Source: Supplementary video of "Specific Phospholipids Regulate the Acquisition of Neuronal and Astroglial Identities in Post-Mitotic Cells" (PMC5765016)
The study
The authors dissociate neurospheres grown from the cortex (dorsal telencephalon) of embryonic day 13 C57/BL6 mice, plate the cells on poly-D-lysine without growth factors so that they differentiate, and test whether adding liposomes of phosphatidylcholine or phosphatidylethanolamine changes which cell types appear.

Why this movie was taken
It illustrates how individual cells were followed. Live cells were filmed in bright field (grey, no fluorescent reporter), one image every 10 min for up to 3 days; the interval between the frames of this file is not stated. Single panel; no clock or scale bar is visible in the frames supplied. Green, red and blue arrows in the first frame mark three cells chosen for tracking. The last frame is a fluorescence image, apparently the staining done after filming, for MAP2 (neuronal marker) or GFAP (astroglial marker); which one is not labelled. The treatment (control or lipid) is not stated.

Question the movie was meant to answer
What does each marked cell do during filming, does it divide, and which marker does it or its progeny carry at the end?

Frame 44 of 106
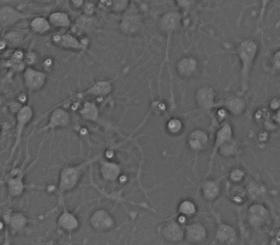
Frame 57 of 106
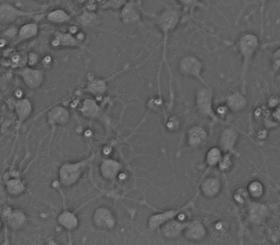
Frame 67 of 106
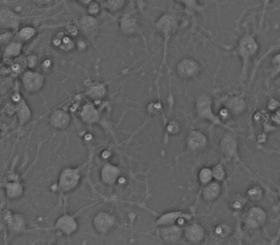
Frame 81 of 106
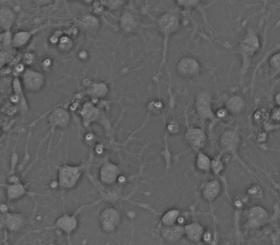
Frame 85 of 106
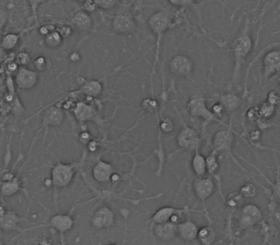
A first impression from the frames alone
The most motile cells appear to carry neither marker. The smooth compact cells make the fastest soma jumps. At 104 they still form the cluster, but allowing for the field shift, their somata are largely dark in both stains, while flat neighbours and the granular partner show frame 106 signal. They may be an unmarked class: migrating neuroblasts before MAP2 build-up, cycling progenitors, or oligodendrocyte precursors. A two-marker count would miss them, so a lipid could change neuron or astroglia proportions by holding cells in this state. Their motility and weak staining are seen; identity is a guess, and fixation may have detached loosely attached cells.

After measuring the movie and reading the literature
One restless cell ends up essentially unstained
In a film of differentiating mouse brain cells, the cell that moved most showed neither the glial nor the neuronal stain above background at the end, but the next most mobile cell did show weak neuronal signal and four of 21 flat cells, three of them nearly still, were just as dark, so no link between movement and lack of a label is shown.

Cells from cortical neurospheres, left without growth factors for three days, become neurons, astroglia, or neither. The first reader noticed that the most mobile cells in this film, smooth compact somata that gather in a cluster, seem to carry neither marker. The tests that would name these cells, a nuclear image with nestin, doublecortin and Olig2, do not exist for this field; the one comparison that could be run came out against the claim.

The movement is real in two cells. The shuttling cell leaves its resting place and returns twice, then departs and docks beside a flat cell at frame 92. It and the upper smooth cell moved 42 and 19 pixels over ten frames (90th percentile); 17 of the 19 other tracked cells moved 1-5.

I registered the last bright-field frame to each stain. By the supplement's legend frame 105 is GFAP and 106 MAP2. Both somata are at background for GFAP, like most flat cells. For MAP2 the shuttler is at background, while the upper cell is above all sampled background, perhaps by spill-over. So one of two motile cells is double-negative. Adding two cropped edge cells, it is 1 of 4, against 4 of 21 flat cells (p=1.00). Displacement and MAP2 are uncorrelated (rho -0.12, p=0.60, 21 cells), and the third most motile cell, the granular partner, carries signal in both stains. Numbers this small cannot exclude a modest link.

The shuttler's darkness may itself be movement or loss. It can cross 12-14 pixels in a frame, the delay before fixation is unknown, and the nearest MAP2 patch lies 8-9 pixels off, by its flat partner. Against that, a fibre that met it at about frame 92 still stops at its former edge.

The proposed consequence, that a two-marker count overlooks such cells, fails. The authors plot MAP2-/GFAP- cells as 'unlabeled' and nestin-only cells as 'unspecified', and report that both lipids reduce them.

Nor is movement of immature cells new. Irregularly moving cortical progenitors later become GFAP+, neuroblasts rather than stem cells move in adult tissue, and weakly MAP2+ cells in embryonic cortical culture can be glial progenitors.

I read the shuttler as an immature cell from the already counted unlabelled pool (about 50%), with displacement or weak MAP2 as main rivals. What is seen is one mobile cell without clear signal; its identity, and why it moves, are untested.

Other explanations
1. The shuttler moved, rounded or detached between frame 104 and the stains (about 25%). FOR: one filmed step can be 12-14 px; an unstated interval is already present at 91-92 (decorrelation 0.415 vs median 0.169); the delay before fixation is unknown; the MAP2 patch nearest it is 8-9 px away, beside its flat partner. AGAINST: surrounding neurites register; the fibre that met it at about frame 92 still ends at its old edge.
2. Weakly MAP2-positive young neuron or glial progenitor (about 20%). FOR: upper and edge cells exceed the 95th background percentile. AGAINST: the shuttler does not; signal over the upper cell is displaced about 6 px towards its granular partner, so may be spill-over.
3. Oligodendrocyte precursor: not favoured; Olig2+ cells are about 3-7% (Fig. 1d by eye), not tested here.
4. Pure registration error (low): sweeps usually leave the shuttler among the dimmest, but up to 8 of 16 flat cells are dimmer at some offsets.

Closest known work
Nearest: PMC5765016 (source, opened): same culture, same field, unlabelled MAP2-/GFAP- class counted under lipids; differs in no motility analysis found.
PMC9630450 (passages opened): mouse cortical progenitors moving rapidly and irregularly in slices became GFAP+ in 15 of 17 clones after four days of culture; radially migrating cells became TuJ1+ in 7 of 7. Same: movement linked to later fate. Differs: slices, labelled cells, fate read days later.
PMC2780296 (passages opened): adult SVZ progenitors static, betaIII-tubulin+ neuroblasts motile. Same: live motility then markers. Differs: tissue and age.
PMC7986526 (passages opened): small weakly MAP2+ cells in embryonic cortical culture are nestin+/Olig2+/NG2+ progenitors giving mostly astrocytes. Same: weak MAP2 in immature cells. Differs: no motility in passages read.
PMC6078350 (passages opened): same tracking software on spinal progenitors; no motility-marker link in passages read.
PMC8110743 (abstract only): bright-field prediction of neural stem cell fate.
Left as new: only the anecdote of one shuttling, unstained cell.

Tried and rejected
Template tracking of the shuttler back from frame 104 lost it before frame 86; replaced by bright-blob tracking checked by eye. Tracks before about frame 27 (upper cell) and 35 (shuttler) were not used. The stained fibre left of the shuttler was tested as its own process and rejected: it grows in beforehand from a stained cell at (62,221) and meets the shuttler at about frame 92. The frame 105 fibre by the granular cell seems to reach it from below, so that cell's values are contaminated. Different marker thresholds did not produce a motile-vs-flat difference. A swap of stain labels was considered because frame 105 cells look neurite-like; it would not change a double-negative reading and was not pursued.

